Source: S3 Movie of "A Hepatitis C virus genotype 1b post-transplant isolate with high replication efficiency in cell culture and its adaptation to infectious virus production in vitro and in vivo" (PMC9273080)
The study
The authors clone an HCV isolate from a liver-transplant patient, passage it in human hepatoma cells, and study its replication, virus production and spread, with JC1 (a genotype 2a chimeric virus) as a reference.

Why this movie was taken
It belongs to live imaging of a spread assay. Huh7-Lunet CD81 cells already carrying HCV (here JC1) and expressing MAVS-GFP-NLS (green, "donor") are seeded together with initially uninfected cells expressing MAVS-mCherry-NLS (red, "recipient"); in the paper's standard assay the ratio is 1:5. Each reporter is held on mitochondria, outside the nucleus, until the HCV NS3-4A protease cuts it; the fluorescent part then moves into the nucleus. Nuclear fluorescence therefore marks an HCV-positive cell, with a delay after infection. Single panel, green and red merged. One image every 30 min for 72 h; clock printed at top left. Scale bar 20 µm.

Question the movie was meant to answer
Do red cells in this field become HCV-positive, when, and where are they relative to any green cells?

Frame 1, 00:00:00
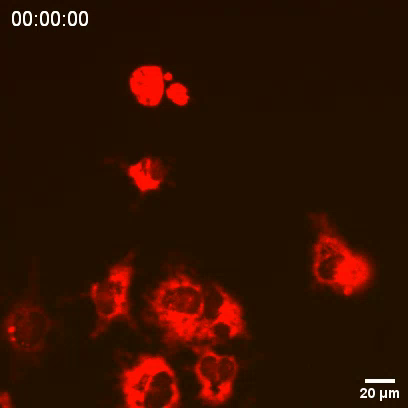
HCV enters hepatoma cells through receptors including CD81, which these Huh7-Lunet cells are engineered to supply. Its RNA is translated into a polyprotein, and the NS3-4A protease released from it helps build the replication machinery. NS3-4A also cuts MAVS, the mitochondrial adaptor that relays RIG-I's detection of viral RNA toward interferon, so the reporter turns an immune-evasion step into an infection readout. Once cut, mCherry-NLS leaves the mitochondria and is imported into the nucleus. The signal must lag behind entry, because translation, protease accumulation and import come first. The experiment asks whether virus from JC1-carrying donors reaches these recipients, through the medium or between touching cells.

At time zero, the attached recipients show no clear sign of protease activity: MAVS-mCherry-NLS fills the mitochondria-rich cytoplasm around darker nuclei, including the paired nuclei of an apparently binucleate cell. Faint nuclear haze in some cells is probably out-of-focus mitochondrial signal, though low-level cleavage cannot be excluded. The compact, evenly bright body with smaller fragments is probably a rounded or dying cell, and cannot be scored. No GFP donor is evident, so any infecting virus would have to come from outside this field or from a donor that arrives later.

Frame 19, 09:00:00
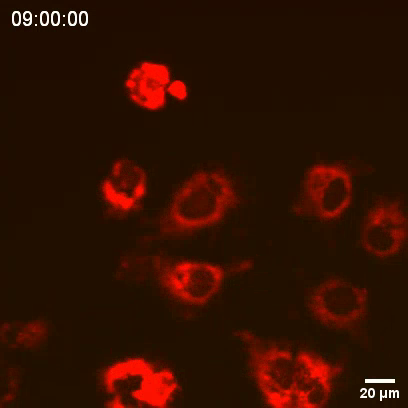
The recipients divide, move and spread, but none yet shows clear NS3-4A activity. In the central group, one cell rounds into a bright, pinched body by 01:30. Flattened cells replace it by 03:00, consistent with division. The bright cell against the right-hand recipient likewise becomes two compact bodies, then two flatter neighbours, so it was probably mitotic. Rounding concentrates the mitochondria, making MAVS-mCherry-NLS look intense and uniform without cleavage. After the cells spread, their nuclei are dark again: uncleaved reporter remains anchored to mitochondria even though division normally opens the nuclear envelope.

The compact body farther up never spreads and becomes patchier, supporting a dying cell. The cell I called binucleate later shows one broad nuclear outline, so its nucleus may have been lobed.

No GFP donor has entered. These recipients are probably uninfected, though entry too recent to yield enough protease would look the same.

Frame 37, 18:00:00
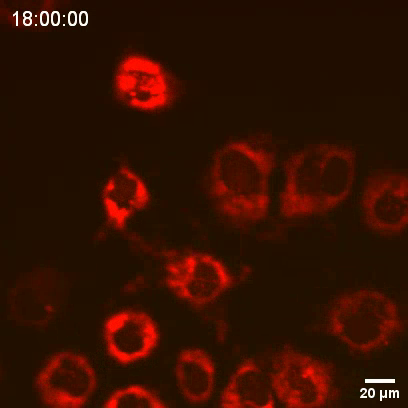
The recipients still show no clear NS3-4A activity at 18 hours: MAVS-mCherry-NLS stays on mitochondria around dark nuclei in every cell that can be scored. The weakly expressing cell at the left is too dim to judge. No GFP donor has appeared, so donor contact is not visible here. Virus in the medium could still have entered some cells without yet producing enough protease.

The cells keep moving. The upper central recipient moves beside its right-hand neighbour, and their facing edges straighten, probably as they make contact. The middle recipient repeatedly redirects its thin extensions while its mitochondria gather mainly on one side of the nucleus. The bright mass at the lower edge resolves by 10:30 into adjacent ring-shaped cells, which could be daughters or a crowded pair coming apart.

My dying-cell reading of the upper body is now weaker: its side fragment merges back by 13:30, and by 18:00 it has a smoother outline and darker interior, so it may be a blebbing cell that survived.

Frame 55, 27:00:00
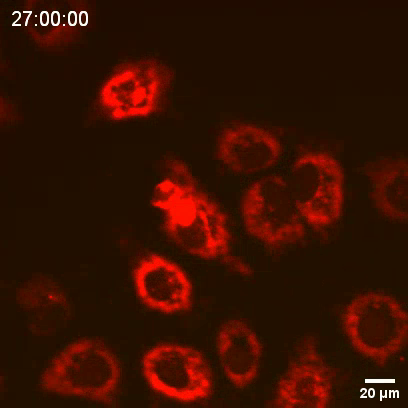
At 27 hours, the recipients still show no clear NS3-4A activity: wherever a nucleus can be judged, it stays darker than the surrounding MAVS-mCherry-NLS-labelled mitochondria. The weakly expressing left-hand cell remains unscorable. With no GFP donor in view, the contacts forming here are only between recipients.

The upper pair closes its gap by 22:30, and its left-hand member then divides. By 23:00 it has contracted into a bright body around a small dark core, by 23:30 it is two compact bodies, and by 24:30 its daughters have respread around dark, re-formed nuclei. With the former partner they make three mitochondria-rich territories. The middle cell migrates up to them, meets them by 24:00, then draws back.

The small bright recipient keeps an intact ring through 26:00. At 26:30 an intense rounded cell with a small dark core lies against the middle cell, and at 27:00 it is a lobed mass. That recipient has probably moved and rounded into mitosis, although early death is possible; its concentrated mitochondria do not indicate cleavage. The uppermost cell is beginning to spread, strengthening the case that it survived.

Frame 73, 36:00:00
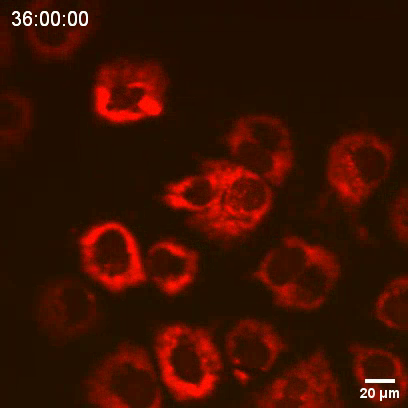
The small recipient completed a division, and its daughters keep MAVS-mCherry-NLS on their mitochondria, so neither yet shows clear NS3-4A activity. The intense mass against the middle cell opens by 28:00 into two compartments with dark nuclei, and two small cells are distinct by 30:00. One daughter moves beside the left-hand recipient, while the other stays against the middle cell. This settles my earlier choice in favour of mitosis over death.

Two more recipients divide nearby. The right-hand one contracts around a dark core at 29:00, is pinched in two at 29:30 and has two patchy daughters by 30:00. Higher up at the right-hand edge, another rounds around a small core at 31:00 and is two bodies at 31:30. Every daughter that can be scored rebuilds a dark nucleus.

The three neighbouring territories separate into three cells. The lower one migrates away and by 36:00 shows two dark nuclear areas, so it may be binucleate or two overlapping cells.

The middle cell's nucleus is hazier than its neighbours' but still dimmer than its mitochondria. Out-of-focus mitochondria could explain this, though low-level cleavage remains possible. With no GFP donor in view, the recipient population is growing without visible spread of infection.

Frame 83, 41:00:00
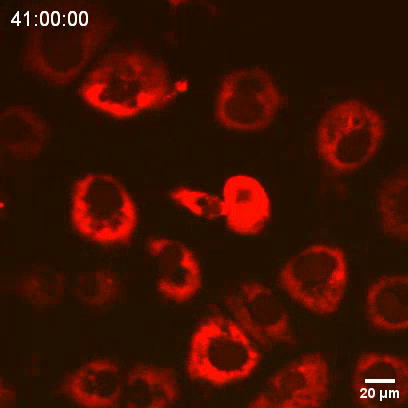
The recipients are still cycling, with no clear NS3-4A activity at 41 hours. The lower-left recipient rounds into a bright body with a small dark core at 39:30, opens out by 40:00, and by 41:00 is two cells with MAVS-mCherry-NLS around dark nuclei. The weakly expressing left-hand cell shrinks at 40:00 and is replaced by two small dim cells, probably daughters.

The middle cell is still spread at 40:00, then rounds within an hour. It is probably entering mitosis: crowded mitochondria make it uniformly intense, while the dark core could be chromosomes and spindle excluding them. This is not evidence of cleavage, and its earlier nuclear haze must be judged again once it flattens; early death could also round it.

The upper cell sheds or tethers a small fragment yet keeps spreading. The lower migrating cell I called possibly binucleate now shows one broad nucleus, weakening that reading. With no GFP donor in view, ongoing division gives no sign that infection has reached these cells.

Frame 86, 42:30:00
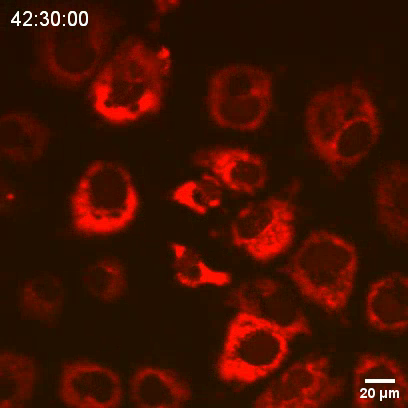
The middle recipient has completed mitosis, which rules out the early death I allowed for. Its rounded body gives way by 41:30 to two unequal masses, the larger already flattening while the smaller stays compact. By 42:00 both have darker nuclear areas, and by 42:30 MAVS-mCherry-NLS is concentrated on mitochondria around each nucleus. Reporter already cut free by NS3-4A should re-enter nuclei once their envelopes re-form, so these dark nuclei weaken the case that the parent's haze was cleavage; the remaining mottling is probably mitochondria above or below the nucleus.

The lower-left daughters likewise change from patchy bodies to clear rings as they respread. The small daughter below the dividing pair stretches and packs mitochondria into its ends, while the strongly expressing lower cell moves against its dim neighbour, probably through migration. With no GFP donor in view and no clearly bright nucleus, these contacts remain between recipients without detectable infection.

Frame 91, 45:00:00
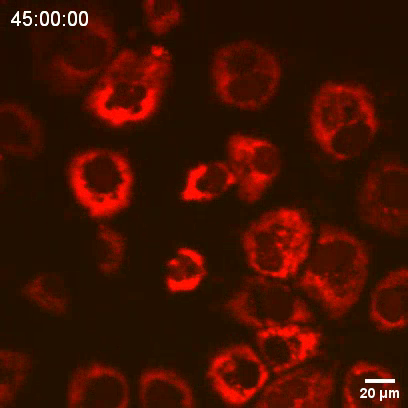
The strongly expressing lower recipient divides, and its daughters re-form nuclei without clear NS3-4A activity. By 43:00 its mitochondria crowd into an intense body around a small dark core, probably the chromosomes and spindle. Two cells are present at 43:30, and by 45:00 each has MAVS-mCherry-NLS around a dark nucleus. One lies against the dim neighbour. As in the earlier divisions, any substantial pool of freed reporter should have collected in these new nuclei.

The small stretched cell withdraws its mitochondria-filled ends by 44:00 and becomes a compact ring, probably by releasing its adhesions and contracting. The spotted cell to its right spreads until it presses against its neighbour. In the adjoining pair higher up, the right-hand cell's nucleus looks hazier than at 42:30 but remains dimmer than its mitochondria. Overlying mitochondria are the likelier cause, though early cleavage is possible and this nucleus deserves following. No GFP donor is in view, so spread remains undetected.

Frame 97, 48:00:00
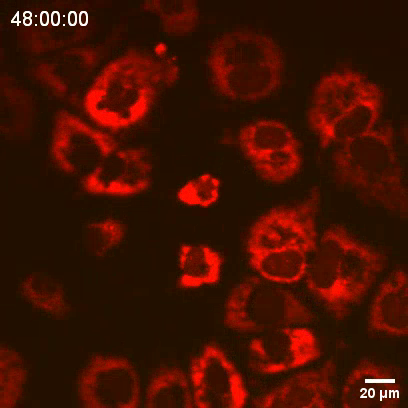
The strongly expressing left-hand recipient divides, and neither daughter shows clear NS3-4A activity. Within 30 minutes it rounds into a compact oval, so concentrated with mitochondria that no core is visible. By 46:00 it has split into two patchy bodies, and by 48:00 both daughters have spread with MAVS-mCherry-NLS around dark, newly re-formed nuclei. The dim upper-left cell contracts around a small dark core at 47:00, then gives way to two faint territories, so it has probably divided too.

The small recipient beside the upper pair loses contact by 47:00 and becomes compact and knobbly, probably by contracting after releasing its adhesions; early death is possible. Its former neighbour's nucleus, the hazy one I flagged, stays dimmer than its mitochondria and does not brighten steadily, weakening the case for cleavage. The lower daughters draw apart as one elongates, probably by migrating. With no GFP donor in view, two days have passed without detectable infection here.

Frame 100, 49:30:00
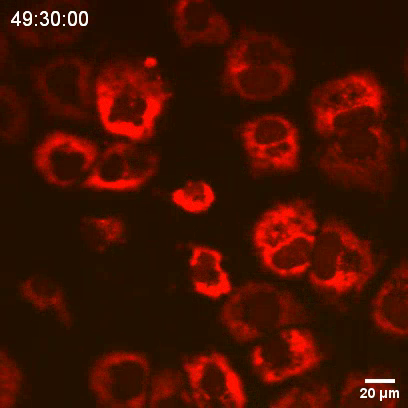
The left-hand daughters finish rebuilding their interphase layout without visible NS3-4A cleavage. By 49:30 one is a smooth ring of MAVS-mCherry-NLS-labelled mitochondria around a dark nucleus. The other also has a well-defined dark nucleus, with its mitochondria packed mainly along one edge. Its second dark area could be mitochondria-poor cytoplasm or a vacuole. With their nuclei re-formed for over an hour, any sizeable pool of freed reporter should have accumulated there.

The small knobbly recipient becomes smoother and rounder without breaking up, which weakens the early-death reading, although it has not respread. The small cell below it elongates and pulls its angular edges into new positions, probably as it shifts its adhesions. The large upper recipient keeps small, round mitochondria-free spots beside its nucleus, perhaps vacuoles or lipid droplets; these do not indicate infection. No GFP donor is in view, and the previously hazy nuclei remain dimmer than their mitochondria, so spread is still undetected.

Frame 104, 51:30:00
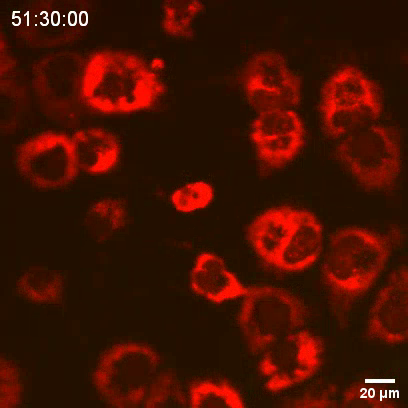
The recipients keep reshaping and making or breaking contacts, still without clear NS3-4A activity. The right-hand left-side daughter retracts between 50:30 and 51:00 into a compact cell with its mitochondria packed away from its sister. Its second dark area vanishes as it shrinks, which favours thin, mitochondria-poor cytoplasm over a stable vacuole.

The small cell below centre pushes out a tapered process from about 50:00, and by 51:30 its tip meets the dim neighbour. The upper-right pair also close their gap, while the spotted cell separates from its right-hand neighbour.

The small rounded recipient is now almost uniformly bright with small dark spots, and its nucleus is hard to tell apart. Mitochondria crowded by contraction are the likeliest cause; rounding for mitosis, early death or cleavage remain possible, so it cannot be scored until it respreads. Elsewhere, scorable nuclei stay dimmer than their mitochondria, and no GFP donor is in view.

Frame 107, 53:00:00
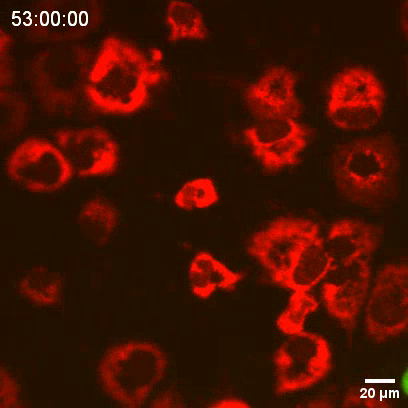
The first JC1-carrying donor has reached the field: MAVS-GFP-NLS signal appears at the lower right margin by 52:30 and is clearer at 53:00. Too little of the cell is inside to tell freed nuclear reporter from mitochondrial reporter. A recipient at the right-hand edge lies just above it, but contact cannot be seen. Any new transmission would still need time to produce enough NS3-4A, and no recipient nucleus is clearly bright yet.

Meanwhile two neighbouring recipients divide. The right-hand neighbour of the spotted central cell contracts around a dark core at 52:00, then flattens into two mitochondria-poor areas by 52:30, probably daughter nuclei; the spotted cell itself does not divide. The dim cell also contracts, withdrawing from the small cell's process, becomes a compact ring at 52:30 and is a pinched, two-lobed body at 53:00, consistent with cytokinesis.

Higher up near the right-hand edge, a dim recipient gathers mitochondria around a sharply dark core, perhaps starting mitosis. The small rounded recipient regains a darker interior, which weakens the cleavage reading.

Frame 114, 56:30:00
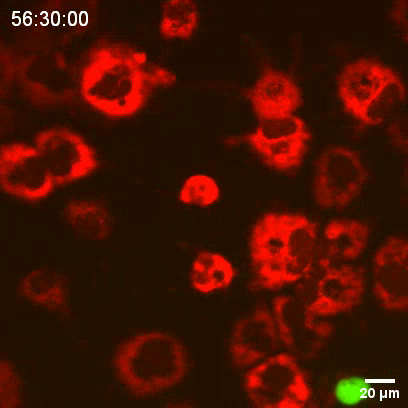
The JC1-carrying donor moves fully into the field, and its MAVS-GFP-NLS signal forms one compact, evenly bright body about the size of a recipient nucleus. With no dark nucleus inside, this probably shows NS3-4A-freed reporter gathered in the nucleus, with the cytoplasm too dim to see, although a rounded whole cell could look similar. The donor travels roughly 40 µm from the margin toward the lower recipients in about three hours. A visible gap remains, so contact is not demonstrated.

The first recipient to suspect lies far from it. In the upper cell of the upper-right pair, the nucleus was much dimmer than the mitochondria at 51:00. The nuclear region rises to the level of the cytoplasm by about 54:30 and is roughly half as bright again by 56:30. Freed mCherry-NLS entering the nucleus would do this, but mitochondria overlying it in a contracted cell contribute, so cleavage is not yet proven.

The dim cell near the right-hand edge splits by 53:30, confirming its mitosis. The lower dim cell also completes cytokinesis, and its daughters spread around dark nuclei, as do those of the spotted cell's neighbour. The small cell withdraws its process and rounds up. Fine streaks across the hazy central nucleus favour overlying mitochondria. The small bright recipient remains unscorable.

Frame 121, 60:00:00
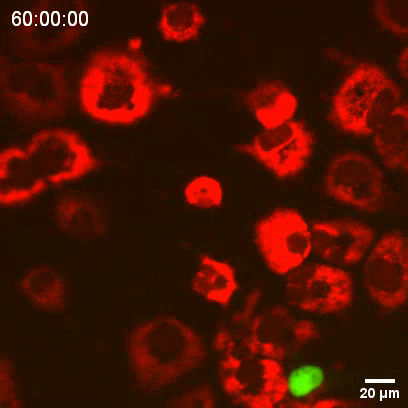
The upper cell of the upper-right pair becomes the first recipient with convincing NS3-4A activity. By 57:00-57:30 MAVS-mCherry-NLS signal fills a sharply bounded nucleus that soon takes a kidney shape of about 330 µm², while the cytoplasm steadily fades, to about a third of the nuclear level or less by 60:00. Crowded mitochondria would not empty the rest of the cell; cleavage and import of the reporter do both. In Huh7 cells intracellular HCV RNA first rises 9-12 hours after inoculation [PMC8310333], so virus probably entered this cell before any donor was in view.

The JC1-carrying donor meanwhile reaches the strongly expressing lower recipient, making short-range or contact-dependent transmission possible there. The visible gap closes by 59:00, and their signals still abut at 60:00. The donor's MAVS-GFP-NLS body becomes a smooth oval with slightly darker patches, possibly nucleoli, which strengthens the nuclear reading; its unseen cytoplasm may have touched the recipient earlier. The recipient keeps MAVS-mCherry-NLS around a dark nucleus, as expected this soon after contact even if virus has entered.

The large central recipient's mottled nuclear area at 59:30 gives way within 30 minutes to a contracted, intense body with a small dark core, probably entering mitosis. The small bright recipient remains unscorable.

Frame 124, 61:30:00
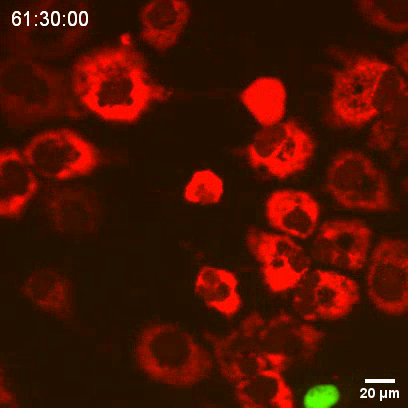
The HCV-positive recipient enters mitosis. Its kidney-shaped, mCherry-NLS-filled nucleus persists to 61:00 while the cytoplasm keeps fading, so NS3-4A is still cutting reporter off the mitochondria or import is still catching up. Within 30 minutes an evenly intense, angular body with no dark core replaces it, and the bright area nearly doubles to about 590 µm². The freed reporter has probably spilled from the nucleus as the envelope broke down; early death is less likely but not excluded, and daughter nuclei would discriminate.

The central recipient completes mitosis, and at least one daughter shows no clear NS3-4A activity. Two mottled cells have replaced its rounded body by 60:30, and by 61:30 the upper daughter holds MAVS-mCherry-NLS on mitochondria around a dark, re-formed nucleus. The lower daughter has several dark compartments and no bright nucleus, perhaps a lobed nucleus or vacuoles.

The JC1-carrying donor's nucleus moves away from the lower recipient, opening a gap by 61:30. It lies about 200 µm from the positive recipient, so no contact there is visible.

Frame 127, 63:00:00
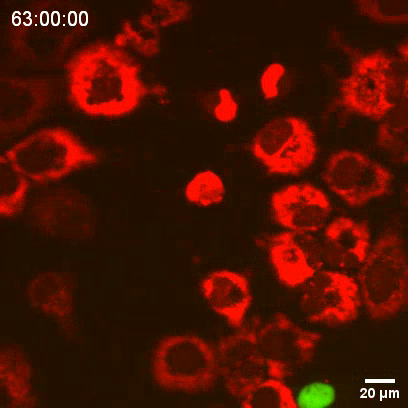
The HCV-positive recipient divides, making two positive cells from one infection. It rounds into a uniformly bright body without a dark core at 62:00, as expected if freed mCherry-NLS fills the cell while the nuclear envelope is open. At 62:30 two daughters each hold a bright mass within diffuse signal. By 63:00 the signal is confined to compact, curved bodies, the re-formed nuclei, beside very dim cytoplasm, so reporter already cut by NS3-4A is re-imported within about half an hour. Neither daughter has a mitochondrial ring, so little uncut reporter was left to inherit.

The donor was never seen near the parent, whose nucleus began to brighten at about the time that donor first appeared at the margin. Virus in the medium or an unseen donor is therefore likelier than contact with this one.

The uppermost recipient also divides, but its daughters respread with mottled, mitochondrial-looking reporter. The donor returns against the lower recipient, whose nucleus stays dark; the small bright recipient remains unscorable.

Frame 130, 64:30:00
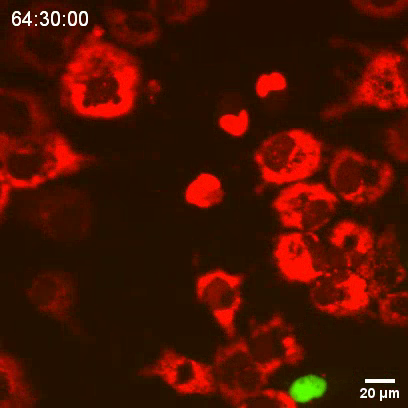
The two positive daughters keep freed mCherry-NLS in their nuclei for another 90 minutes. Their compact, curved nuclei broaden into kidney- and heart-shaped bodies by 64:30, probably as chromatin decondenses, while the cytoplasm stays barely above background. A daughter of the uppermost recipient instead rebuilds a MAVS-mCherry-NLS ring around a dark nucleus, so division alone does not produce this pattern.

The small bright recipient has a smooth bright mass beside a dimmer wedge, possibly a reporter-filled nucleus beside cytoplasm. Its wedge, however, keeps far more reporter than the almost empty cytoplasm of the positive daughters and has not faded over several hours. Crowded mitochondria beside a dim, displaced nucleus fit at least as well, so it remains only a suspect.

The JC1-carrying donor's nucleus stays close to the lower recipient, which moves partly out of view without showing cleavage. The neighbouring ring-shaped recipient contracts around a small dark core by 64:30, perhaps entering mitosis. The dim right-edge cell contracts at 64:00 and gives way to two territories, probably by division.

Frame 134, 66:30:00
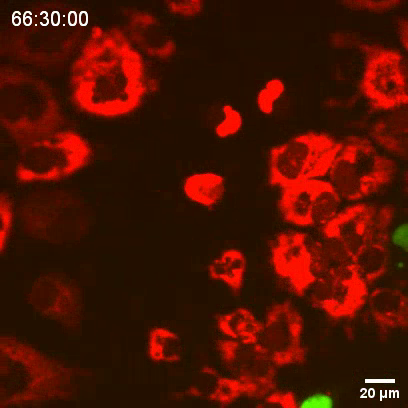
Two more recipients divide and rebuild dark nuclei, giving a useful control for the positive pair. The lower cell already contracting splits into two round bodies by 65:00. The cell above it rounds around a small dark core at 65:00, becomes uniformly bright at 65:30, and is two cells by 66:00. By 66:30 its daughters carry MAVS-mCherry-NLS around dark compartments, with no bright nucleus. Uniform brightness during rounding, which I counted toward cleavage at 62:00, is therefore not specific; the daughters' nuclear signal is the real evidence.

That signal persists in both positive daughters, so freed reporter is retained. Their nuclei narrow into bent, lobed shapes instead of continuing to broaden, perhaps deformed by cytoskeletal forces as the cells move.

The small bright recipient keeps its bright mass and dimmer wedge, remaining suspect but unproven. A second, dimmer MAVS-GFP-NLS cell enters beside the crowded right-hand recipients from 65:00, while the first donor partly leaves; contact with the newcomer is not visible.

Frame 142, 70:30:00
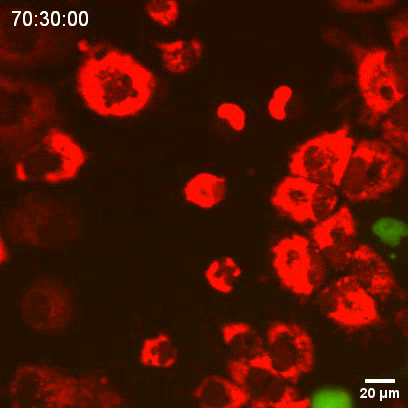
HCV remains established in the two positive daughters, and no other recipient joins them convincingly. Both keep mCherry-NLS confined to the nucleus with very dim cytoplasm. One bent nucleus relaxes into a smoother bean by 70:30, so its earlier narrowing was reversible, while the other stays bean-shaped.

The first JC1-carrying donor is probably entering mitosis at the lower margin. Its intense MAVS-GFP-NLS nucleus is intact at 69:00; by 69:30 the signal has dropped to about half and spreads through a broad cell with a faint process, as expected if the nuclear envelope opens and freed reporter spills out. It is a broad, blurred body at 70:00-70:30, probably rounded and partly out of focus.

The second JC1-carrying donor moves inward. Its compact MAVS-GFP-NLS signal, with no dark nucleus inside, suggests freed nuclear reporter. It stops roughly 10 µm from the crowded recipients, so its unseen cytoplasm may touch them. They keep mostly mitochondrial signal; one nearby cell turns grainy and its nucleus becomes hard to score. Transmission now would probably register too late for this movie.

The small bright recipient keeps its bright mass and dim wedge. The mass is larger than either positive daughter nucleus but smaller than their parent's nucleus before division, so size does not settle whether it is nucleus or mitochondria. It remains unproven.

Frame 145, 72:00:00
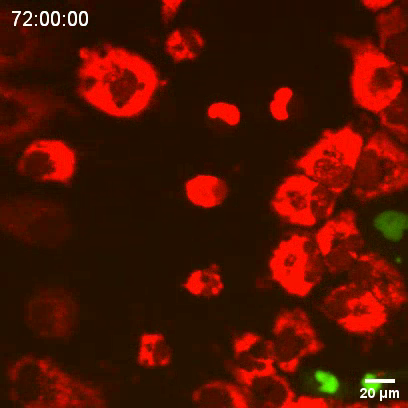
The first JC1-carrying donor divides and passes its freed reporter to both daughters, repeating what the positive recipient did near 62 hours. Its spread, rounded body of the preceding hour was therefore mitotic. At 71:00 MAVS-GFP-NLS signal fills two joined cells, already stronger in the left-hand daughter's nuclear region. By 71:30 it is concentrated in two compact bodies with faint cytoplasm, as expected when cleaved reporter is imported into re-forming nuclei. This supports both the donor's nuclear reading and the view that the recipient was positive before it divided.

The left daughter's faint cytoplasm comes close to the lower recipients, but their nuclei stay dark, as do most scorable nuclei near the second donor. The small bright recipient still has a dim wedge with far more reporter than the cytoplasm of the positive daughters, so it lacks the emptying that accompanied nuclear signal in their parent; it ends unproven.

At 72 hours, the two daughters of one infected cell remain the only convincing HCV-positive recipients. No donor was seen beside their parent, so virus in the medium or an earlier, unseen contact remains the likeliest source.

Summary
Each reporter stays anchored to mitochondria through its MAVS segment until HCV NS3-4A cuts it; the freed fluorescent part is then imported into the nucleus. Through the first two days, scorable MAVS-mCherry-NLS recipients kept dark nuclei while they migrated and divided repeatedly. Mitosis crowded their mitochondria into bright bodies, but daughters rebuilt mitochondrial rings around dark nuclei, showing no detectable cleavage.

One recipient then became positive. Its nuclear region matched its cytoplasm by about 54:30 and was a sharply bounded, kidney-shaped bright nucleus by 57:30; the cytoplasm emptied through 61:00. It rounded at 61:30–62:00 and divided, and from 63:00 to 72:00 both daughters had bright nuclei and almost empty cytoplasm. A JC1-carrying donor appeared at the margin at 52:30, carried a compact, probably nuclear MAVS-GFP-NLS signal, and abutted a different, lower recipient by 59:00. A second donor appeared from 65:00, and the first divided at about 71:00. Most other scorable recipients still had mitochondrial reporter at the end.

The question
Yes for one recipient: it very probably became HCV-positive, with nuclear signal rising from about 54:30, convincing from 57:30, and kept by both daughters to 72:00. Its dark nucleus at 41:00 is the baseline. Another JC1 movie of this study shows the same nuclear filling with cytoplasmic emptying over a few hours. At 61:30 it was about 200 µm from the only visible donor. Since HCV RNA first rises 9–12 hours after inoculation of Huh7 cells [PMC8310333], virus probably entered before about 45 hours, when no donor was in view. It was born in the division at 23:30, and its sister's descendants stayed dark, which suggests, without proving, entry after that. Virus in the medium or an earlier contact outside the field's evidence remain possible; route and source are not shown. The lower recipient beside the first donor stayed dark, but 13 hours after contact may be shorter than the reporting delay. One event cannot measure spread.

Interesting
1. Positive cells divide and pass freed reporter to both daughters (recipient near 62:00, donor near 71:00), so counting nuclei could overstate transmission. I am confident of reporter inheritance, but not that both daughters inherit replicating virus. Lineage tracking followed by HCV RNA and NS5A staining would test it.

2. The positive recipient's nucleus is kidney-shaped before it divides, and both daughters' nuclei are bent or bean-shaped to 72:00. Incomplete rounding after mitosis cannot explain the parent. A mitochondria-poor region in the notch, cytoskeletal force or infection-induced membranes could. Confidence in an infection effect is low: this is one lineage, and many positive nuclei in another JC1 movie are smooth ovals. Uninfected cells expressing free mCherry-NLS would be the control, with a separate nuclear label in both.

3. The small central recipient stays compact from 47:00, without dividing or fragmenting. Its dim part never emptied as the positive cells' cytoplasm did, which argues against complete cleavage. Stress, weak adhesion, cell-cycle arrest or unresolved infection are possible; confidence in any cause is low. DNA, viability and cell-cycle markers plus NS5A staining would separate them.

